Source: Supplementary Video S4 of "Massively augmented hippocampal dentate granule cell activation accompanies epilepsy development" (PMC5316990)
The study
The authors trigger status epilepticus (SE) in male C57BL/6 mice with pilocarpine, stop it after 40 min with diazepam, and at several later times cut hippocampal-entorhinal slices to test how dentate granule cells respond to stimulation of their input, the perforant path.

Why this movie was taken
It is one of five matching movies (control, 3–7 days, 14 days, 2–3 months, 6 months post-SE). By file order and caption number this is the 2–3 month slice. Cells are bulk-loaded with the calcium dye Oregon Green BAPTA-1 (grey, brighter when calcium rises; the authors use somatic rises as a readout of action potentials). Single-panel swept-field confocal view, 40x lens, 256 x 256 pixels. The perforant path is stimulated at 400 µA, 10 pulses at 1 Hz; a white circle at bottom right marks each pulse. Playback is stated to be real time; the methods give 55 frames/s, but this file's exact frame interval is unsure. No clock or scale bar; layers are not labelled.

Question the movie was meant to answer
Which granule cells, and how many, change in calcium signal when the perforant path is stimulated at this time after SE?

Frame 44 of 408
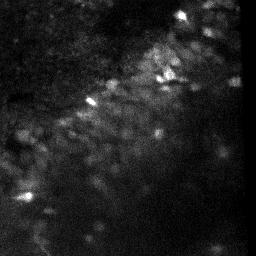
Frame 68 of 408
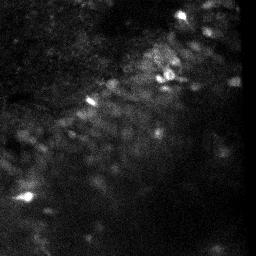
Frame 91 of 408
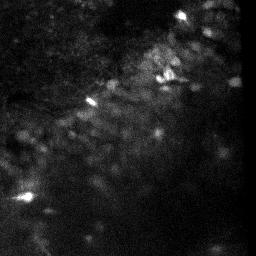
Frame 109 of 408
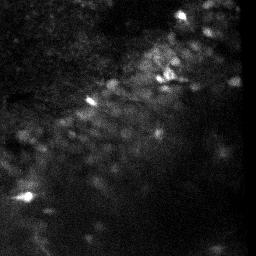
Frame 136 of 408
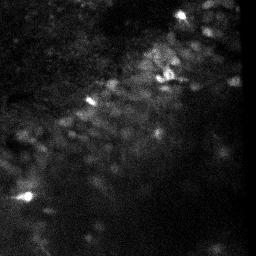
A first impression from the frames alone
Each of ten perforant path volleys recruits largely the same, very broad set of granule cells. Frames and traces: after each marker the band rises by about 15-18% within a few frames. At any one pulse 60-72 of 97 traced somata exceed 5%, and 48 do so at every pulse. The brightest somata stay flat, which argues against an illumination step. Established: the healthy dentate fires sparsely, and the control movie measured the same way gave 2-6 of 122. Inference: the gate is open and stays open at 1 Hz, through weaker inhibition, stronger synapses or more excitable cells. Shared glow makes the count an upper estimate: only about 31 somata stand clearly above their surround at eight or more pulses.

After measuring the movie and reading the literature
Many epileptic dentate cells answer repeated pulses
In one slice from an epileptic mouse, 26 of 54 dentate granule cells brightened at eight or more of ten input pulses against 1 of 60 in the control slice, although removing shared background glow cuts the 26 to between 9 and 20.

A healthy dentate gyrus lets a strong perforant path volley fire few granule cells. In this slice, cut 2-3 months after status epilepticus, ten volleys at about 1 Hz each light up much of the granule cell band. First the caution: spots between somata pass the raw 5% test as often as somata do, and repeat from pulse to pulse as well. The reader's raw count, and raw repeatability, therefore cannot stand for spiking cells, and no electrode record exists for this field.

The response itself is real. It follows the markers while the molecular layer hardly changes and nine of the ten brightest somata stay within 2.5%, without motion or an illumination step that could make it. Of 54 somata chosen blind to the response, 30-36 exceed 5% at each pulse, against 0.4% of sham windows. With a noise test added, 26 of 54 respond at eight or more pulses, and 20, 18 or 9 after removing half, 70% or all of the local surround. The same subtraction leaves 18% or 8% of gap trials but 37% or 26% of soma trials, so a somatic signal remains. The control movie gives 1 of 60 raw and none corrected; the 14-day movie 2 of 84; the 3-7 day and 6-month movies are broad.

The corrected set repeats: overlap 0.58 where chance gives 0.16, and more than in gaps. It is not identical each time. Three of 26 strong cells fail outright on at least one pulse, six of 260 trials where noise predicts 0.2, though one cell supplies four of the six.

The source paper already reports the main result, 81% of cells at 400 uA against 21% in controls, and cites these videos for it. Its slices vary widely. It also supplies the cause, which the movie does not test: smaller inhibitory currents, imitation by partial GABA-A block, partial rescue by glutamine, and a share for recurrent mossy fibres shown by kainate-receptor block. Larger transients per spike help cells over a fixed threshold.

What the paper does not plot is identity from pulse to pulse. Healthy granule cells in vivo answer a natural stimulus unreliably, but that stimulus is far from a maximal shock. An identical shock to the same fibres should recruit the same cells, each condition is one slice, and the few control responders repeat too. I take the repetition and the corrected count as a small quantitative note on a published finding.

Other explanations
1. Neuropil, out-of-focus somata and processes make most raw responders. For: gaps pass as often as somata and have like absolute dF; at full subtraction the active fraction halves, 54 to 26%; the hilar side rises about 2 on 9 and decays faster than the band. Against: after equal subtraction somata exceed gaps about 2-3 fold; single-cell failures; full subtraction also removes real neighbouring signal, so 26% is a low estimate. About 40% for more than half of raw responders; under 5% for the whole difference from control.
2. Larger calcium transient per spike lifts cells over a fixed threshold. For: 10.9 versus 6.6% per spike. Against: control single-spike events already average above 5%. A contributor; under 10% as main cause.
3. Stronger effective stimulation or better fibre placement in this one slice. For: n = 1 slice, not checkable in the movie. Against: paper has 8 slices from 3 mice, two intensities, unchanged input-output. About 10%.
4. Recurrent mossy-fibre excitation larger than disinhibition. For: sprouting and UBP-310 effect. Against: glutamine rescue. About 20%.
5. Illumination, motion or display step. Against: checks. Under 1%.

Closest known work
Nearest: PMC5316990 (opened; source). Same slices, stimulus, breadth and mechanism. Left as new: only pulse-by-pulse overlap and failure counts, and a glow-corrected count.
PMC8920506 (opened, passages): same kind of assay in Scn1a+/- slices, 0.51 versus 0.16 responders to 4 x 400 uA; different model, attributed to excess excitation. No pulse-by-pulse identity in the passages read.
PMC12697386 (opened, passages): in vivo air puff, healthy mice; 32% of cells active at least once, 18% exactly once, and half of the selected responders answer <25% of stimuli. It already reports repeat-trial reliability of granule cells, in the opposite regime and with a natural stimulus.
PMC5519560 (opened, passages): OGB neuropil more reliable than somata in visual cortex, contamination scale about 0.6; same pitfall, other tissue.
PMC5103275: seen in search, not opened.

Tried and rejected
Illumination, motion, repeated frames or saturation as the source: rejected. 2:1 alternation in the cell at row 37, column 171: rejected, failures at pulses 1, 4, 8, 10. Shared failure pulses across cells: not found, residual correlations 0.02-0.13. Failures as photometric noise: rejected. Raw repeatability as proof of a fixed cell set: rejected, gaps repeat too. Band-pixel fraction above 5% (70-80%) as recruitment: rejected, it counts glow. Run-down across the train: mild, 0.84. Tests that cannot be run here: cell-attached recording in this field, weaker stimuli, other rates, drugs, more slices. A title search for an earlier paper on sparse granule cell activation returned no copy of it.

